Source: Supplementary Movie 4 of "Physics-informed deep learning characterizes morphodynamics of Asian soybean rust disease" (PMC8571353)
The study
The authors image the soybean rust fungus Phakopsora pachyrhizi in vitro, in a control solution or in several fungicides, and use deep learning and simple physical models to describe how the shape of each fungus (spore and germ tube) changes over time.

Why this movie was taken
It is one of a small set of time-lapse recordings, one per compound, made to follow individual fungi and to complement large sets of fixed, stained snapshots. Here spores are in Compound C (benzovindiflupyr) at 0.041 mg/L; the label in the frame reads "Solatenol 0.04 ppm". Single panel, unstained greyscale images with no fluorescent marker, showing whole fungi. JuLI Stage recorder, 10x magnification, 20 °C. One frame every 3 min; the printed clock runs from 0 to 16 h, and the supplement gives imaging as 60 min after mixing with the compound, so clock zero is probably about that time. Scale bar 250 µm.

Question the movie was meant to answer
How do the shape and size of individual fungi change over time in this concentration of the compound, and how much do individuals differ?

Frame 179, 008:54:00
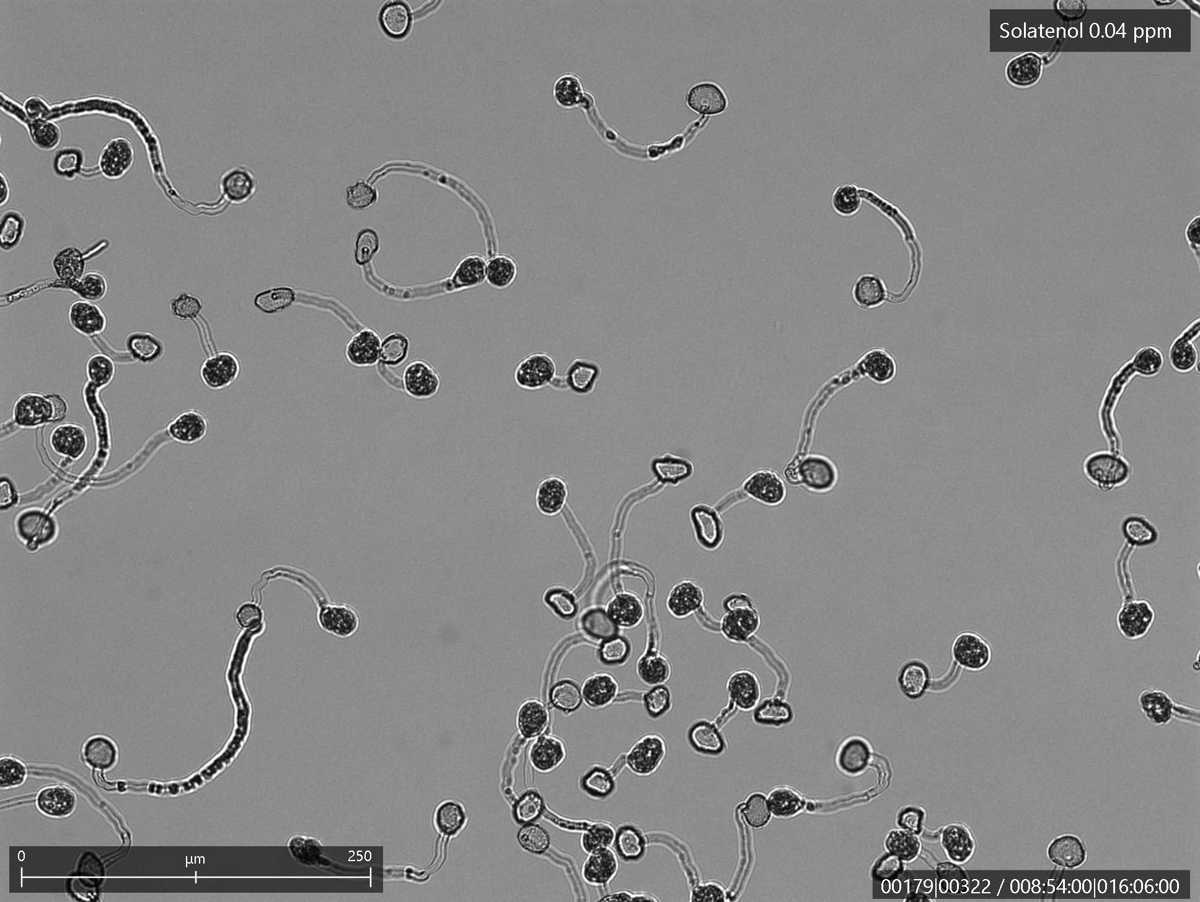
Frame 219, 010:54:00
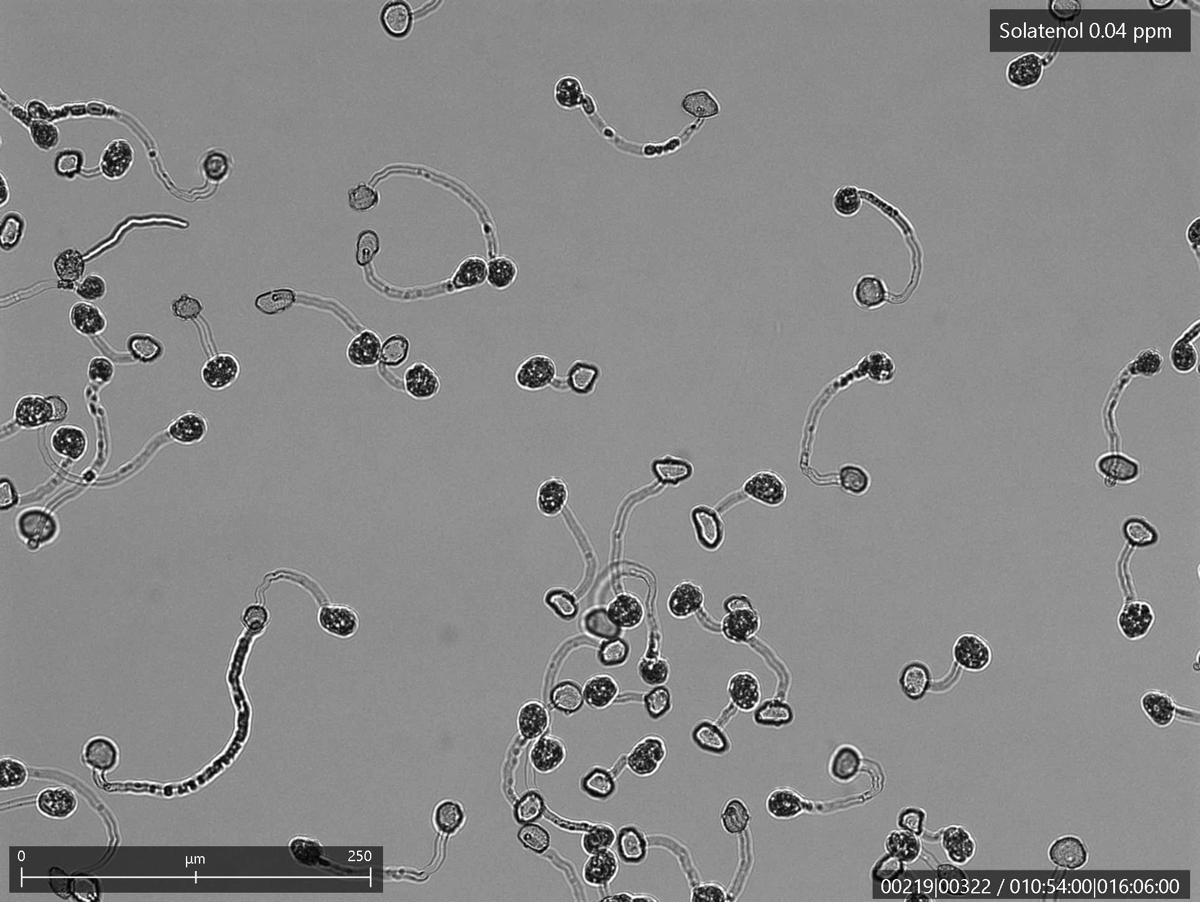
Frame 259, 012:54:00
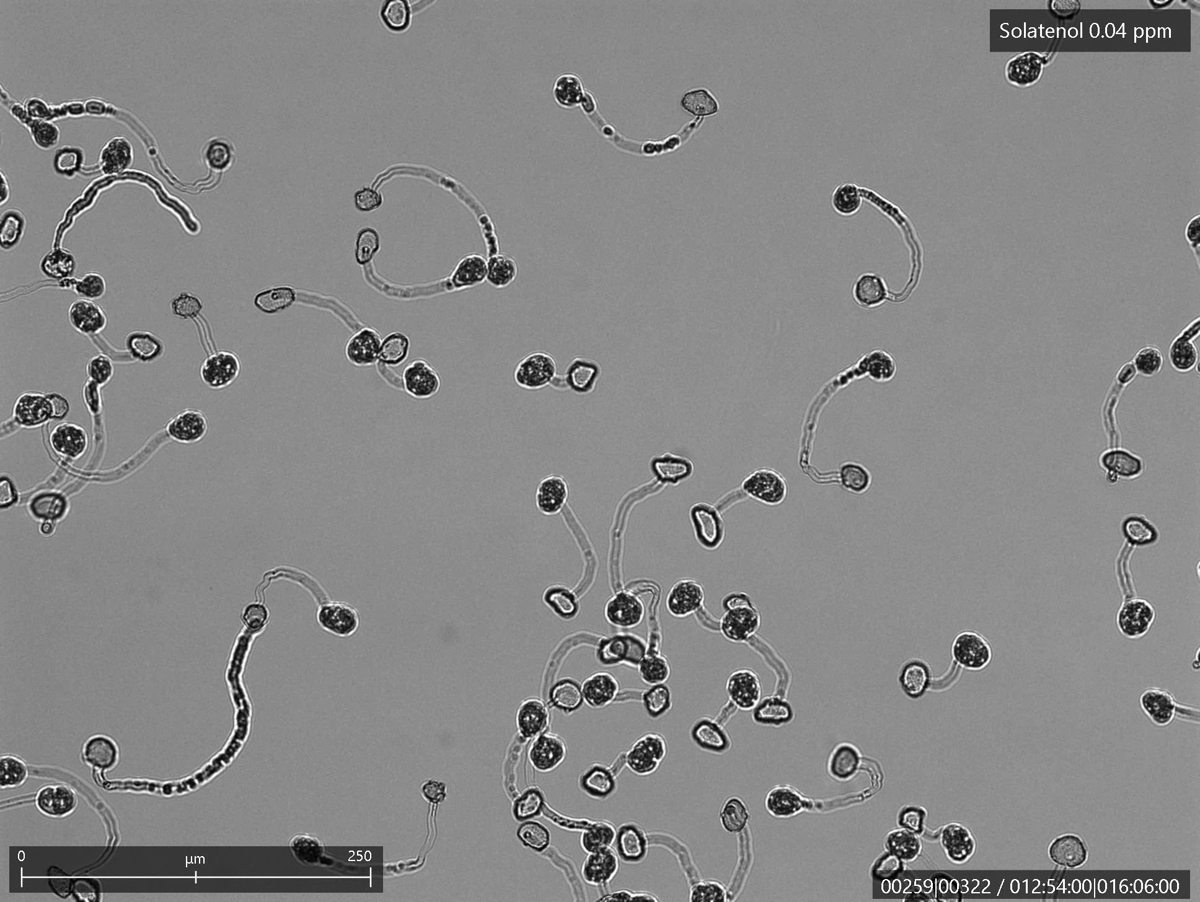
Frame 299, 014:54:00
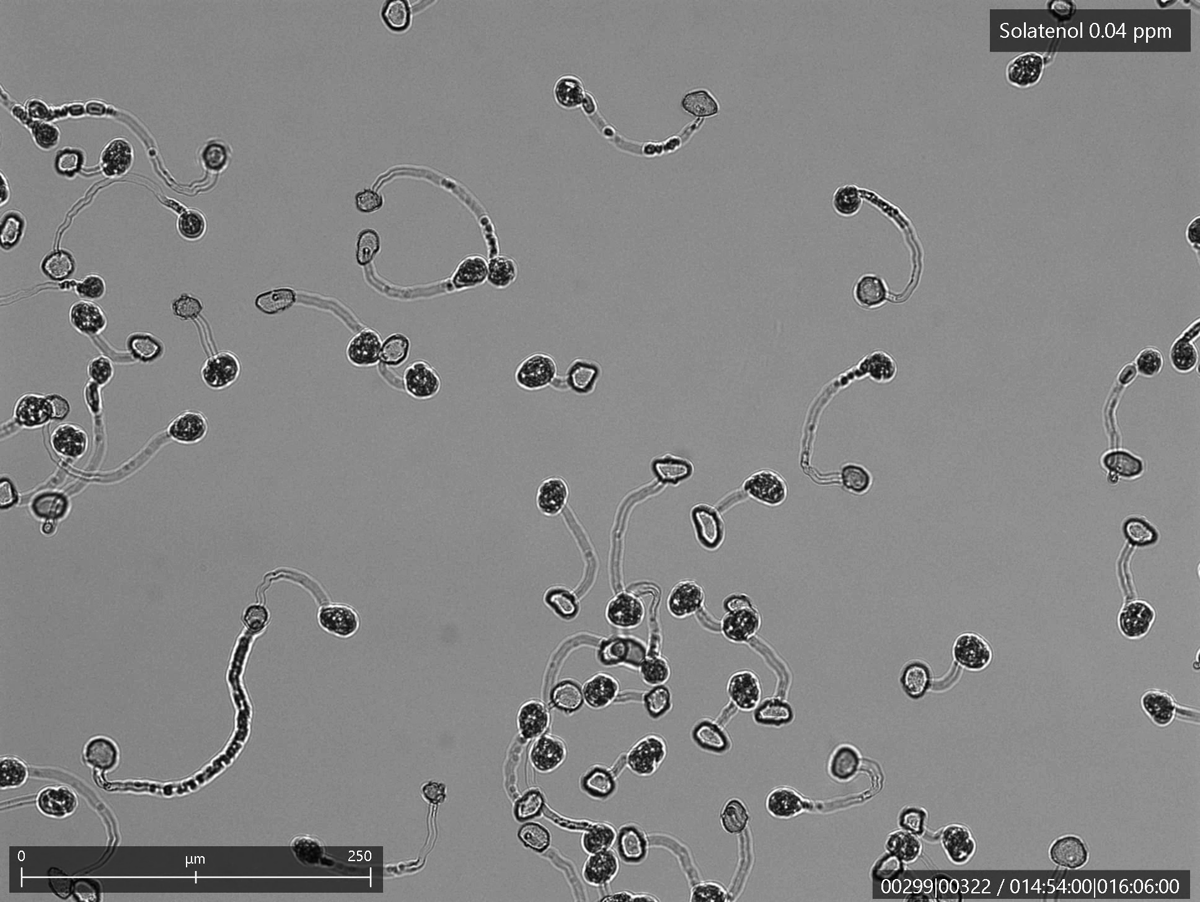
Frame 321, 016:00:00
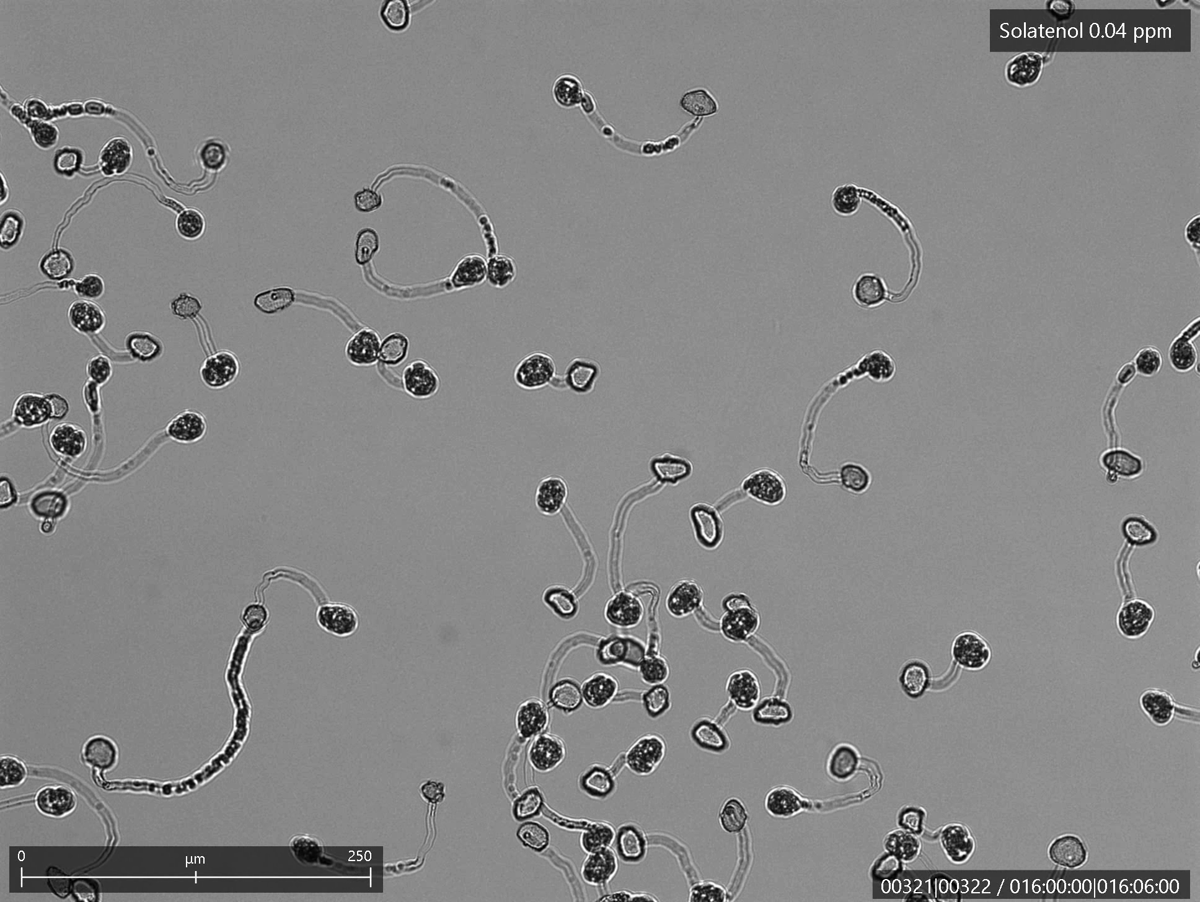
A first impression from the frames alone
Contents return abruptly from appressorium side into cleared tubes. Seen in the notes and consistent with the sheets: in the crossing-tube fungus a dark spindle disappears by 11:33 and is back by 11:36; in the arched tube about 30 µm refills between 12:00 and 12:03 and then persists. Established: tip growth near 0.5-1 µm/min cannot do this. Inference: sudden backflow through an incomplete septum after a pressure change. In the arched case the appressorium touches a neighbour's, so donation through a fusion is a further, untested source.

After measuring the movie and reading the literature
Stalled infection cells spill contents back into tubes
In one movie of soybean rust under a low dose of a respiration-blocking fungicide, three infection cells (a fourth is probable) pushed dense contents back into an emptied germ tube within minutes, close to the time their internal movement stopped for good, which looks more like cell failure than a living reflux or a gift from a neighbour.

A rust germ tube normally empties forward: contents move into the appressorium and leave a clear tube. The first reader saw dense contents return to two cleared tubes. Both returns are in the pixels. A third fungus does something similar, and a fourth probably does.

What cannot be tested comes first. Nothing here marks septum, membrane, pressure or death, and there is one movie per condition.

The arched tube is the clean case. After clearing, two dark beads crept toward the appressorium. Both stopped at frames 235-237, when the tube darkened in one step; background and three other tubes did not change. Fifteen minutes later, between 241 and 242, about 30 µm filled from the neck. Dark pixels rose from 27 to 166 and stayed near 185. A 3.6 px stage jump occurs at 242 but reverses at 243; the refill remains at frame 320.

Internal motion helps to separate explanations. The arched tube's appressorium shimmered until 238, was disturbed at 239-240, rearranged at 242, and was then still. Its touching neighbour kept moving and lost no area, which speaks against a gift through fusion.

Across the field, 10 of 35 filled appressoria end still, as judged by eye from a check. All three refilling fungi are among the ten. Lasting stillness begins at 239, 234 and 194; refills come at 242, 233 and 204-205. The probable fourth is still from 221, with a dark body at its neck between 218 and 228.

Some results cut the other way. The fungus at (850,198) went still at 159 and never refilled, and refill was not established in five further still bodies. The crossing fungus was still from about 162 and yet moved its contents at 210-233, so stillness is not death. In the third fungus, stillness leads refill by about half an hour. The far patch in the arched tube is not well explained by neck flow alone.

My reading, at about 60%, is failure of the appressorium or its neck, with discharge into its own tube. Sudden backflow, the reader's phrase, is supported; an incomplete septum is untested and fusion is unlikely.

The same scan found no refill among the inspected hits in DMSO or carbendazim. In a cruder automatic count, 0 of 9 DMSO and 0 of 5 carbendazim bodies were still late, against 8 of 31 here; that shows an association in single movies, not a drug effect. Compounds B and X could not be scored.

The paper analyses outlines to 210 min and does not describe these events. Pressure-driven bleeding between compartments is known, as is retraction behind an advancing tip; return from a rust appressorium is the part not found.

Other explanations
1. Living backflow through an incomplete septum (about 18%): fits direction and speed; but motion does not resume and the tube is not re-cleared in the 3 cases. No septum was seen either way.
2. Coagulation or changed refraction of material already in the tube (about 14%): would fit the tube darkening at 236-237 and the far patch about 60 µm from the spore, which direct neck flow explains less well; does not readily explain a block continuous with the neck plus rearrangement inside the appressorium.
3. Donation by fusion from the touching neighbour (about 3%): neighbour's area, darkness and motion unchanged.
4. Focus, rotation or stage artefact (about 5%): the jump at 242 reverses, the refill stays to 320; background and other tubes are unchanged at the earlier step. Tube rotation could contribute to the crossing spindle's changing form.
5. A jolt as trigger: jumps of similar size at 152-153, 279-280 and 309-310 coincide with none of the refills, but a contribution at 242 cannot be excluded.

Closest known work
Nearest opened: PMC5656841 (passages). Laser-ruptured Zymoseptoria cells bleed cytoplasm, pressure drops, septa bend toward the collapsed cell and pores seal. Same: pressure-driven flow after one compartment fails. Differs: ascomycete, imposed wound, bleeding outward, sealing succeeds. Left as new: spontaneous return of contents from an appressorium into its emptied germ tube, in a rust, in 3 fungi.
PMC3098242 (passages opened): Ustilago maydis leaves empty collapsed sections behind retraction septa. Same: basidiomycete moving contents forward before an appressorium. Differs: no return in the passages read.
Not opened: PMC3431228 (P. pachyrhizi appressorium genes and proteins); PMC5745230 (septal pore sealing review).
Three searches found no such return in a rust; that is a limited search.

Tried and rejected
Stage jump or focus as cause of the arched refill (registered; persists). Fusion donation (neighbour unchanged). Global brightness change at 236-237 (controls flat). Intensity balance (does not close). Stillness alone as the cause: (850,198) is still with no refill. Correlation dips per frame peak at 153-157 and 228-229, not 242. Other scan hits inspected were mainly flipping spores, late growing tubes and shifting beads; a hit near the still body (657,669) at frame 229 was not inspected. First scan gave no output; rerun at half resolution covers frame 116 onward.

